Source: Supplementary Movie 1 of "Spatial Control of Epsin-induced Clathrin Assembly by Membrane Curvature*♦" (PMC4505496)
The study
The authors rebuild clathrin assembly outside cells, using purified proteins and artificial lipid membranes of different shapes, and film it by fluorescence microscopy to test how the clathrin adaptor epsin works.

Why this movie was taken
It follows clathrin arriving on large vesicles and thin membrane tubes present in the same field. There are no cells. The membranes (DOPC, DOPS, 5 mol% PIP2, trace DiD lipid dye) are lightly tethered to PEG-coated glass in a flow cell. They were first coated with 200 nM Alexa Fluor 488-labelled full-length rat epsin1 and unbound epsin was washed out; then 40 nM Texas Red-labelled goat brain clathrin was flowed in. Single panel, widefield, 100x objective, 25 °C. The signal shown is clathrin fluorescence, with contrast inverted, so darker means more clathrin. The large round object is a vesicle and the thin lines are membrane tubes. The printed clock runs from 0.1 to 142.3 s; many file frames are repeats. Scale bar 5 µm.

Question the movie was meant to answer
When and where does clathrin fluorescence appear on the epsin-coated vesicle and tubes, and how does its distribution change over time?

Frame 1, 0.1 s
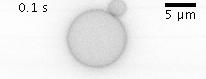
Clathrin cannot bind lipid itself, so here it depends on epsin. From other work, epsin's folded ENTH domain grips PIP2 and inserts a short amphipathic helix into the membrane, while its long disordered tail carries motifs that bind the terminal domains of clathrin triskelia. Held at the surface this way, the three-legged triskelia can interlock into curved lattices; in cells, such coats help shape endocytic pits. This preparation has only lipid, epsin and clathrin, with no AP2, cargo or uncoating machinery. It tests whether epsin alone can recruit and organise clathrin, and whether the nearly flat wall of a giant vesicle and the highly curved wall of a tube differ in doing so.

At this moment there is no sign of lattice assembly. The large vesicle, about 10 µm across, and the smaller one touching it carry a weak, even signal without distinct puncta. The rim looks stronger because the membrane is seen edge-on there, and the darker contact is probably two membranes overlapping. The tubes are barely detectable as faint lines, partly because they hold so little membrane. The even vesicle signal could be the first bound, unclustered clathrin, or spillover from labelled epsin or DiD; one frame cannot separate these.

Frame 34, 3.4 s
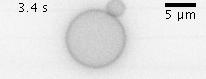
Clathrin is probably just reaching these membranes, and no lattice assembly is visible yet. The fluid around the vesicles stays nearly blank until about 1.6 s, then gains a weak, field-wide signal through 3.4 s, as expected if labelled triskelia are entering with the flow. This timing weakens one reading of the first frame: the vesicle's even signal came before the rise, so it was probably mostly spillover from epsin or DiD rather than bound clathrin.

Both vesicles darken only modestly, by an amount similar to their surroundings. Because widefield also collects light from fluid above and below them, this rise cannot be assigned to membrane binding. Some triskelia may already be held by epsin tails, but they would have to be sparse or evenly spread, since no puncta appear on the vesicles. The tubes also remain faint, with no local enrichment, so neither membrane shape shows a visible head start.

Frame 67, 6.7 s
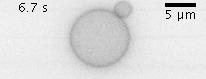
Clathrin is probably still building up in the fluid, with no visible sign of assembly on either membrane shape. The surrounding signal creeps up between 3.4 and 6.7 s, while the vesicle walls and rims darken no more than the fluid does. No puncta last from one moment to the next, and the tubes stay barely above background. Any triskelia already held by epsin tails are therefore too few or too evenly spread to detect, so coat nucleation, which needs several triskelia to interlock, has not visibly begun.

The clearest change is mechanical. After about 6.1 s the large vesicle shifts by roughly half a micrometre, and its small neighbour moves farther, sliding or rolling along the shared contact. Flow dragging on loosely tethered membranes probably explains this, rather than clathrin. A slight point on the large vesicle's side, near a faint tube, may be a tube junction or tether under tension, but one moment cannot establish that. The darker contact travels with the pair, supporting membrane overlap.

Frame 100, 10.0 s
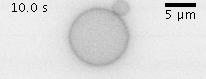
Clathrin assembly still has not visibly begun. The vesicle walls, rims and tubes gain no clear signal over their surroundings, and no punctum persists on either membrane shape. Epsin-held triskelia, if present, remain too sparse or too evenly spread to detect.

What the membranes do instead is move. The large vesicle travels about 1.5 µm roughly along the line of the tubes until about 8.2 s, then returns almost to its starting place by 10.0 s, staying round throughout. Uneven flow acting on a loosely tethered vesicle probably explains this; the return suggests that tethers or an attached tube pull it back, although a change in flow could do the same. A slight point recurs on its side level with a faint tube, which modestly favours a membrane connection there.

The small vesicle stays in contact but blurs from about 8.8 s, probably because it has rolled out of focus, so its paler look is not clathrin loss.

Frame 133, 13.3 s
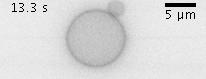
Clathrin still shows no detectable assembly on either membrane shape by 13.3 s. The vesicle wall stays smooth and any overall darkening is slight, no more than the surrounding fluid could account for. The rim gains no lasting puncta, and the darker contact between the vesicles still fits overlapping membranes. A short stretch of tube stands out near 12.1 s but does not persist, so it is not evidence of a coat nucleating on high curvature. If triskelia are binding epsin tails, they remain too few or too dispersed to see.

The large vesicle moves back about half a micrometre along the tube axis by 11.2 s and then only jitters. It is completing its return from the swing that peaked near 8.5 s, so the whole out-and-back movement took roughly 5 s. Such a full return fits elastic restraint by tethers or an attached tube, or a brief surge of flow that has ended. Faint tube signal lies on both sides at its equator, keeping a membrane connection plausible. The small vesicle sharpens around 12.1–12.7 s and blurs again by 13.3 s, supporting focus drift rather than clathrin gain or loss.

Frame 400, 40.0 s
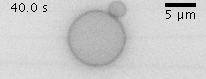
Clathrin continues to accumulate in the fluid without visibly nucleating a coat. Between 13.3 and 40.0 s the fluid signal rises by about two thirds, and the vesicle face and rim darken by the same absolute amount, so the wall's excess over its surroundings does not grow. Some uniform binding could be hidden, because the vesicle's lumen displaces labelled fluid, but no net gain is measurable. The rim stays smooth, with no lasting puncta.

The tubes remain faint. The lower one, beside the large vesicle, brightens by perhaps a third over this interval even when its blur is allowed for, while the equatorial tube changes little. Dispersed triskelia held by epsin on that tube are possible, but its visibility wavers with focus, so the gain is only suggestive.

The large vesicle swings about 2 µm along the tube axis twice, peaking near 21.7 and 35.2 s and mostly returning within about 2–3 s each time. These swings follow the one at 8.5 s at nearly equal spacing, about 13 s, which points to pulsed flow acting against elastic restraint. The vesicle also becomes about 3% narrower, perhaps from focus, slight osmotic water loss or membrane drawn elsewhere. The small vesicle is sharper and still attached, with a darker contact consistent with overlapping membranes.

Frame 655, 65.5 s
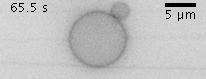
Clathrin shows its first hints of local gathering late in this interval. From about 55 s the rim nearest the uppermost tube and the junction of the equatorial tube with the large vesicle both rise slightly but steadily above their earlier levels. The gains are still weak and smooth, with no distinct puncta, so early epsin-linked clathrin is probable rather than proven, and focus could contribute. The broad face of the vesicle darkens only as much as the fluid between 40.0 and 65.5 s, so most of the wall gains no measurable clathrin of its own.

The lower tube is already visible at 40–45 s, fades almost completely near 57 s, and returns from about 57.5 s, before the vesicle moves. That flicker is a focus effect, not a sudden onset of binding. Allowing for blur, its signal still creeps up by roughly a tenth to a quarter, so some recruitment by tube-bound epsin is possible. The equatorial tube beyond its junction stays faint.

The contact between the vesicles darkens slightly more than the fluid from about 50 s. Overlapping membranes remain the likelier main cause, although early clathrin there is possible. The vesicle swings about 2 µm at 48.1 and again at 61.6 s, returning each time, which keeps the 13 s rhythm.

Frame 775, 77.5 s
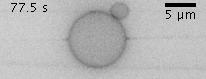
Clathrin is now probably concentrating at several places at once: both necks where the equatorial tubes join the large vesicle, and the rim near the uppermost and lower tubes. The stronger neck is a visible spot by 67.6 s and roughly doubles by 77.5 s; the weaker one stands out from about 73.6 s. Epsin-bound clathrin could be nucleating where flat wall bends sharply into tube. A slight point was there from the first seconds, so extra membrane in the neck could produce part of the signal, but a steady gain through changes of focus makes focus alone unlikely.

The tube beyond the stronger neck also roughly doubles within its first 2 µm. The rim facing the uppermost tube strengthens steadily and stays with the vesicle as it moves, and the opposite edge follows more weakly. These could be clathrin on the vesicle wall or on tube lying against it. The necks therefore have no clear head start over the edges, while the broad vesicle face still gains nothing beyond the fluid. At 77.5 s fluid and vesicle darken abruptly together, which is not binding.

The vesicle's swing of about 2 µm along this tube, peaking near 74.8 s and nearly reversed by 77.5 s, strengthens the case that the tube is connected and restrains it.

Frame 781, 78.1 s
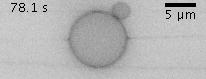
Clathrin distribution does not visibly change over these 0.6 s. The whole field, fluid included, is already darker at 77.5 s, peaks at 77.8 s and has only partly recovered by 78.1 s, which is too fast and too uniform for triskelia binding and leaving. Fluid, vesicle face and rim all change by about the same absolute amount, so added background such as stray light is likelier than stronger excitation, which would have raised the brighter membranes more. The momentary graininess of the rim fades as this passes and is not evidence of new clusters, but the broader enrichment of the rim near the uppermost tube remains.

The spots at both equatorial tube junctions survive this fluctuation and travel with the vesicle as it shifts about 0.2 µm. They therefore belong to the membrane necks, although clathrin gathering on epsin there still cannot be told apart from extra membrane in the neck. The tube beyond the stronger spot looks more continuous at 78.1 s, but a gain within 0.3 s fits focus or straightening better than new clathrin.

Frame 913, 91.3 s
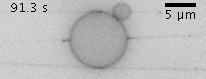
Clathrin now forms discrete patches, both on the tubes and at the vesicle's edge. The first punctum clear of a neck appears at 80.8 s, about 1 µm out on the equatorial tube at the weaker neck, and slides to about 2.5 µm by 83 s. It is bright as soon as it is seen and does not grow there, so a cluster that slid off the neck or landed from the fluid is likelier than a coat nucleating on the spot. As the vesicle swings away from 85.6 s the punctum follows and overtakes it, merges with the neck near 88 s, then separates again to about 0.8 µm. Epsin-linked triskelia on fluid lipid could move this way as one patch.

Weaker beads dot the lower tube, and one about 10 µm along the opposite equatorial tube persists from about 90 s and drifts toward the vesicle. The fluid signal rises only slightly, so free clathrin cannot explain these local gains.

The edge patches near the uppermost and lower tubes strengthen to nearly twice the rim between them, and at 88 s parts of both slide about 1 µm or more ahead of the vesicle. They are thus persistent and mobile, although wall and overlying tube cannot yet be separated. Tubes and edge therefore cluster over much the same period.

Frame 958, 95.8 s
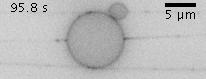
Clathrin puncta now separate clearly from the vesicle necks and slide along the tubes as discrete patches. The punctum near the weaker neck keeps within about 1 µm of the wall until 94.3 s, then moves out to about 1.4 µm by 95.8 s, leaving a small spot at the neck. It outruns the vesicle, which shifts only about 0.5 µm the same way, so it is not rigidly attached to the neck.

The bead far along the opposite equatorial tube drifts about 1.7 µm in the same direction, which there brings it toward the vesicle. A bead on the faint uppermost tube drifts that way too, at roughly 0.5 µm per second. A loose particle in the fluid moves likewise at about 5 µm per second, so flow is probably dragging patches that epsin holds to fluid lipid.

The edge patch near the uppermost tube also slides, about 1.2 µm around the top of the vesicle relative to its centre. Wall and tube run nearly parallel there, so this alone does not show which membrane carries it. Overall, puncta are mostly moving, with modest growth: the tube just beyond the stronger neck and the upper edge patch strengthen somewhat.

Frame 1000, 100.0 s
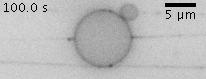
Clathrin patches keep sliding rather than growing much, and they now reverse direction. Until about 98.5 s, beads on the uppermost and lower tubes drift the same way as before; by 100.0 s they have moved about 3 µm back, as another swing of the vesicle begins. The large vesicle travels only about 1.2 µm in that time. Reversed flow dragging epsin-anchored patches along fluid lipid probably explains this, since the bare tube has no built-in direction.

The punctum near the weaker neck closes from about 1.4 to 1 µm, partly before the vesicle surges, then travels with it without merging. It therefore remains a discrete, mobile patch.

The patch already present at the large vesicle's lower edge splits by 98.5 s. Its leading part slides about 1.7 µm ahead of its earlier place on the vesicle by 100.0 s, while the trailing part stays nearly where it was. The patch at the upper edge slides the same way by about 1 µm, so rolling of the vesicle, which would carry top and bottom in opposite directions, cannot explain both. Splitting suggests neighbouring clusters rather than one solid coat. Whether they lie on the wall or on tube pressed against it is not resolved here.

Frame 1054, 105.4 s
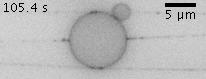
Clathrin patches on the tubes are now growing as well as moving. A weak bead on the stronger-neck tube slides from about 3.2 µm at 101.2 s to 2.3 µm at 105.4 s and roughly doubles in strength, most of it by 102.7 s. A fainter one beyond the known punctum on the opposite tube comes in from about 3.1 to 2.1 µm and also strengthens. Neither has a matching fluid increase, which favours triskelia joining epsin-held patches, although merging of smaller beads or better focus could contribute.

The curved vesicle wall probably carries some patches too. Between 100.0 and 102.7 s, the patch near the top of the large vesicle appears to follow the bend of the wall rather than the nearly straight uppermost tube. The lower-edge patch remains ambiguous.

By 103.6 s both edge patches have started back as the vesicle returns by roughly 1.4 µm from its 101.2 s peak, sliding farther than the vesicle itself. They look elongated or double, probably as neighbouring clusters. Their shared direction fits flow over fluid lipid. The weaker-neck punctum stays about 0.8 µm out, unmerged.

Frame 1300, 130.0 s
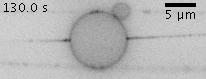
Clathrin is now concentrating on the highly curved membrane beside the large vesicle, and the equatorial tubes are filling from isolated beads into nearly continuous stretches. Signal on the stronger-neck tube about doubles between 105.4 and 130.0 s, even 5 µm and more from the neck, and both tubes taper outward. The lower tube is about as sharp at 118.6 s as at 105.4 s, so focus alone does not explain the gain. Triskelia are probably joining epsin-linked patches until the gaps blur together.

Beads can still be followed within the darker line. On the stronger-neck tube they creep toward the vesicle, from about 2.3 and 6.6 µm to 1.5 and 4 µm, so pile-up contributes there. Beads on the opposite tube creep the same way, which there is away from the vesicle, yet its neck also about doubles. Pile-up from outside therefore cannot explain that neck; local recruitment or supply from the vesicle wall is likelier. Its punctum stays about 0.7–0.8 µm out, joined to the neck by signal.

The vesicle face and fluid change little. The top and lower-edge patches persist and slide together with the swings at 114.4 and 127.6 s; the lower one remains distinct at 126.7 s while the lower tube blurs, which favours clathrin on the vesicle wall.

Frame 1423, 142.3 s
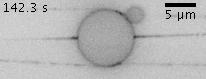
Clathrin now occupies separate mobile patches on the large vesicle's wall, while its tubes and necks remain the other main sites of enrichment. As the vesicle moves back about 0.6 µm by 134.2 s, pauses, then advances about 1.7 µm after 138.1 s, both edge patches shift the same way and outrun it. By 142.3 s the lower one lies about 2–2.5 µm farther around the wall and the upper one probably 3 µm or more, up to the contact with the small vesicle. Both bend with the outline, leaving the nearly straight tubes, so they belong to the wall or to membrane closely applied to it. Probably flow drags epsin-linked clathrin clusters through fluid lipid. The lower patch also strengthens clearly over these 12 s, so the patches are growing or gathering as well as moving.

The weaker-neck punctum now blends into the neck, and signal still tapers along both equatorial tubes. The lower tube sharpens into dashes, largely through refocusing.

The wall between patches, the small vesicle and the fluid change little. Clathrin thus ends clustered rather than as a uniform coat, with no visible budding or tube breakage. Whether the patches are closed lattices is below this resolution.

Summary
Clathrin cannot bind lipid directly, so here it depends on epsin, whose ENTH domain grips PIP2 and whose disordered tail is known to capture triskelia. Fluid signal began rising about 1.6 s, rose steeply at first and levelled off by about 115 s. The broad vesicle face darkened only in step with the fluid throughout, so it gained no measurable even coat. Local gains came later and at several sites together: from about 55–65 s at one tube neck and at the rim near the uppermost tube, clearer by 77.5 s, with the second neck and lower edge following. A discrete punctum appeared on a tube at 80.8 s, already bright, and the edge patches were sliding by 88 s. Beads then slid back and forth with the flow, and by 118.6 s the equatorial tubes were filling into nearly continuous signal tapering away from the necks. By 142.3 s patches clearly followed the curve of the vesicle wall. Local gains continued after the fluid levelled off, so clathrin was probably concentrating into epsin-linked clusters. No budding or tube breakage was seen.

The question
The movie answers this largely. Clathrin accumulates far more, relative to starting signal, on tubes than on most of the vesicle wall: the stronger-neck tube beyond 5 µm ends about eight times brighter and the lower tube about four times, while the vesicle face gains nothing beyond the fluid. This fits preferential assembly on tubes and necks. The wall is not empty, however: it carries a few dense, mobile patches that began about as early as the necks, so tubes do not clearly come first. Distribution changes from even signal (0.1 and 13.3 s), through weak local enrichment (65–77 s) and mobile puncta (81–105 s), to tapering tube stretches plus wall patches (142.3 s). Sparse uniform binding could be hidden by fluid signal and probable spillover. Without a lipid channel, preference per membrane area cannot be quantified, and lattice structure is unresolved.

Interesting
1. Visible clathrin clustering lags its arrival by about a minute, then continues on a fluid plateau. Nucleation may be limiting, or slow arrival of clathrin may be. In the companion film of epsin-coated supported tubes, an even line at 20 s shows foci by 40 s, so the lag is not fixed. Moderately sure. Vary clathrin concentration and epsin density, using TIRF to reject fluid signal.

2. The vesicle swings about 2 µm every 13.2 s, ten times before a last one begins, from before visible clustering to the end. This regularity favours pulsed pumping, with tethers or tubes assisting return. Patches on tubes and wall slide with it, often farther than the vesicle, so epsin-clathrin clusters remain laterally mobile. Fairly sure of the motion, less of its cause. Stop or change the pulsing, and bleach single patches to test subunit exchange.

3. The vesicle stays round with a bare face and few patches, and the equatorial tubes strengthen most near the necks. In other work, epsin with about tenfold more clathrin and more PIP2 visibly deformed most giant vesicles, and high tension blocked assembly when the adaptor was AP180 [PMC4346611]. Curvature, tension or dose could each explain the difference. Beads drift toward one neck but away from the other while both strengthen, so flow pile-up is not the whole cause. Low confidence. Measure clathrin relative to DiD and epsin along aspirated tubes under controlled tension, without flow.

